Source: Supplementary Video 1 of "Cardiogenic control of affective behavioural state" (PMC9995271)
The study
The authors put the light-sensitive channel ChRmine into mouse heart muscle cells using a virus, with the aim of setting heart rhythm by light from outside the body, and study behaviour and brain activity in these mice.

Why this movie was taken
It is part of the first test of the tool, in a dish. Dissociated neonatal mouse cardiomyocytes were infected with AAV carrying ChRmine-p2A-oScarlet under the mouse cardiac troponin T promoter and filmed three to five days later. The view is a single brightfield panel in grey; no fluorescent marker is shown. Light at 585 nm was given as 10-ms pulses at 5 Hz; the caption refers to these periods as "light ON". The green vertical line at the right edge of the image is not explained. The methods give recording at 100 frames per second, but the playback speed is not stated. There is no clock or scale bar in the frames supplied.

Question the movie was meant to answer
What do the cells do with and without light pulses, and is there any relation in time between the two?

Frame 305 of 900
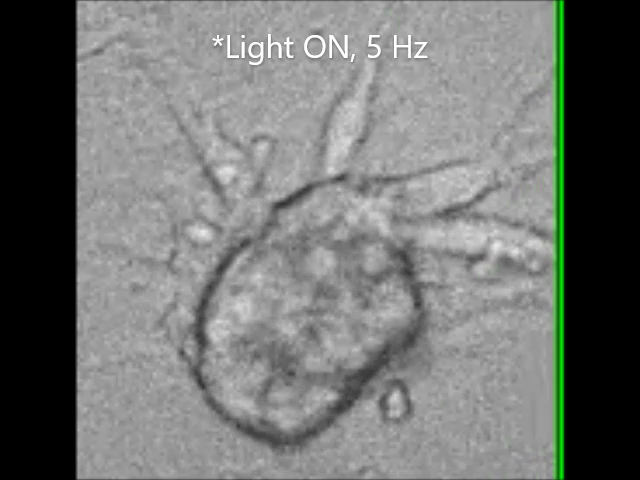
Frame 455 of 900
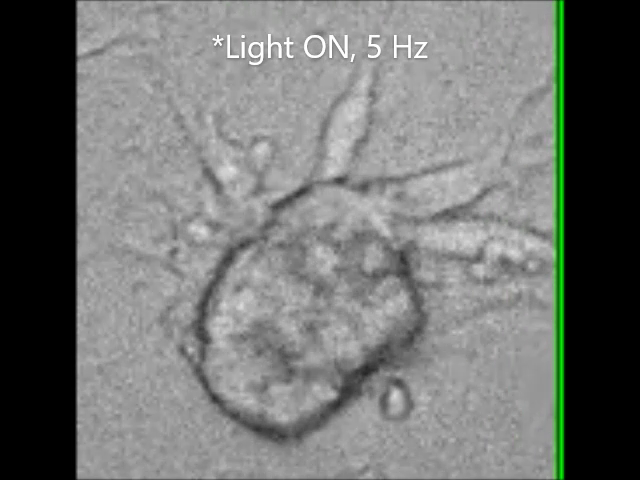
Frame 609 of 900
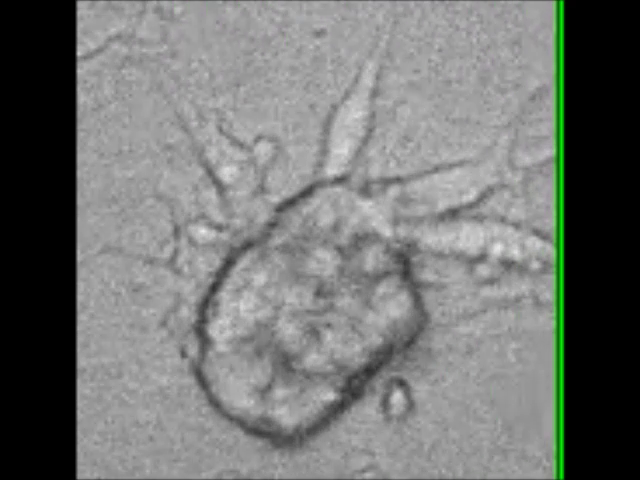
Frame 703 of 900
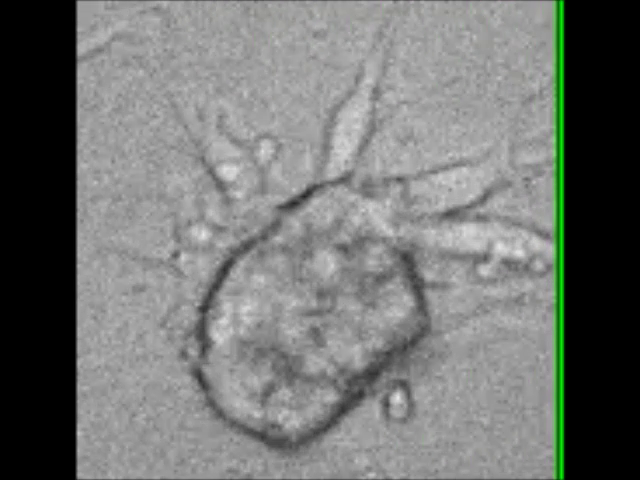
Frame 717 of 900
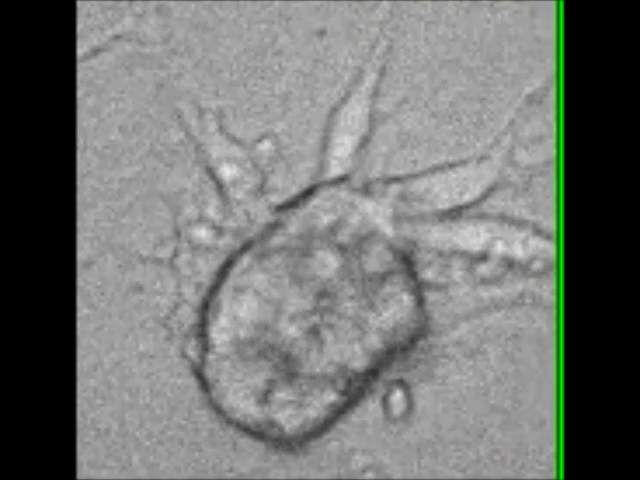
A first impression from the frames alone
Resting length shortens gradually across the light train and recovers slowly, like a tonic component added to the twitches. Seen: at 305 the clump relaxes almost fully after its first labelled beat. The kymograph then shows the relaxed edge creeping inward over many beats (by eye, roughly the first 100 to 150 frames of light) while the peak-contraction edge moves the same way. After the last beat near 597 the edge returns with a time constant of about 28 frames, whereas an unlit twitch is largely over in four to six frames. Inference: simple overlap of one twitch with the next should reach steady state within a beat or two, so a build-up over tens of beats points to something that accumulates. Candidates are diastolic calcium, intracellular sodium acting through sodium-calcium exchange, lingering ChRmine current from slow closing (PMC9385719), or viscoelastic creep. In an animal, such a shift could impair filling at fast optical pacing.

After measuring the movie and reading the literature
Heart clump stays partly shortened during fast pacing
In one clump of mouse heart cells filmed through one train of 50 light-driven beats, the resting shape became gradually more shortened and took one to two seconds to recover, which the paper's own trace of this movie already shows.

The cause cannot be settled here: there is no electrical pacing, opsin-free control or calcium or voltage signal, and only one clump and one train. The one available test of rate, whether unlit beats also leave a slow residue, is inconclusive: positive before the light, but zero with a wide interval for the three beats afterwards.

What is seen is firm. During 50 light-driven beats the clump stops returning to its resting outline. All 49 sampled troughs lie above the highest of 15 unlit values at the same delay. Just after the last beat, 29 of 45 usable rim angles are still more than 1 px inward, at the tip and the right; the left and upper left are not shifted. Recovery takes 44-51 frames, about 1.5-1.7 s at the inferred 30 frames/s, not 28 frames. The pre-light image then returns almost exactly, which excludes drift, focus and lasting damage.

Checking my first report changed one part. I had described an immediate step at the first lit beat and a flat stretch. With three samples per beat, the early trough sample also catches the next beat's upstroke. A kernel fitted to unlit beats predicts 0.22 for the first trough, and 0.21 was measured. After this is removed, the slow part grows from near zero to 0.28 of a twitch by beat 20 and 0.39 by beat 50, while twitches keep about the same size. So the growing peaks are mostly the baseline moving. Overlap alone leaves no tail, and even a widened twitch fails after the train. The exact build-up time depends on the model.

The first reader's argument that something slow accumulates is therefore supported; the proposed causes are untested. I favour a rate effect (about 0.5): lit twitches are not prolonged, and the remaining shift has the pattern of the late tail of unlit twitches more than of their peak. Against this, each lit beat leaves about twice the unlit residue in the fit, though the interval reaches one. Added ion entry through ChRmine (0.25) and viscoelastic creep (0.2) remain. Channel current alone is too brief, closing near 50 ms (inferred), although other channelrhodopsins depolarize heart cells between pulses at such rates.

The observation is not new. Extended Data Fig. 1a is the authors' trace of this movie and plainly shows the raised trough line, plateau and slow return, though the passages read do not discuss it. That trace also steps up at the first beat, which I could not test for overlap. Effects on filling in a living heart are speculation.

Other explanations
(1) Light-specific depolarization or extra ion entry through ChRmine: about 0.25. For: lit residue roughly twofold; no unlit control at 5 Hz; other channelrhodopsins leave residual current and depolarized voltage at 1-10 Hz (PMC8448166). Against: closing near 50 ms for ChRmine (inferred from T119A at about 25 ms being two-fold faster, non-cardiac recordings) cannot itself last 1.5 s; lit twitches are not prolonged; the apparent first-beat step, which I had counted for this, is reproduced by overlap plus upstroke. The paper's 100 frames/s trace does step up at beat 1 (by eye about 17% of the first twitch); whether overlap alone gives that is untested.
(2) Viscoelastic creep or slow recoil: about 0.2. For: regional, exponential-like recovery; twitch size unchanged on a shifted baseline. Against: nothing decisive in brightfield.
(3) Fast twitch overlap only: about 0.03. Leaves troughs near 0.1-0.2 late in the train against 0.42 and no tail. A 1.6-fold wider lit twitch matches the troughs but not the tail (error after train 0.18 against 0.016).
(4) Drift, focus or sampling: about 0.02. Background 151.2-151.6 throughout and rest image restored at 751-793. Sampling distorts early troughs, not the tail.

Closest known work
PMC9995271 (opened, source): plots the same shift from the same movie, without comment. Nothing remains new in the observation; only the separation of slow part from overlap, the regional map and the fitted times are added here.
PMC8448166 (opened), nearest outside paper: neonatal rat heart cells with H134R, CatCh, ReaChR or GtACR1; 10-ms pulses at 1-10 Hz; residual current and voltage before the next pulse rise with rate; slow closing of ReaChR may cause end-diastolic depolarization. Same pulses; differs in channel and in not measuring shortening in the passages read.
PMC9385719 (opened): ChRmine structure and closing; no heart muscle.
PMC10730631 (opened): BiPOLES heart tissue; diastolic potential unaffected by pulse duration, prolonged light depolarizes; different tool.
PMC13484016 (opened): optically tachypaced atrial tissue; incomplete relaxation in burst-evoked fibrillation-like episodes; different state.
Raised diastolic tension at fast pacing is established physiology (knowledge; no paper opened).

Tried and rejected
Withdrawn: my earlier claims of a first-beat step, a flat stretch of nine beats and a shared build-up and decay time. The superposition in a check omitted the next beat's upstroke; a check includes it (0.14 of the 0.21 at beat 1). Even the phase-matched comparison (beat 1 0.21 against 0.03-0.09 in 8 of 8 unlit beats) has this flaw.
The residue model of a check predicts raw troughs poorly at first (0.01 against 0.14).
Trough-only exponential: tau 187 +/- 119, useless; peaks 45 +/- 6.
First contour left the clump, replaced in a check. Loose cell rejected as y reference because it moves with beats. Checks failed.
Ten searches gave no direct report on ChRmine and resting length.

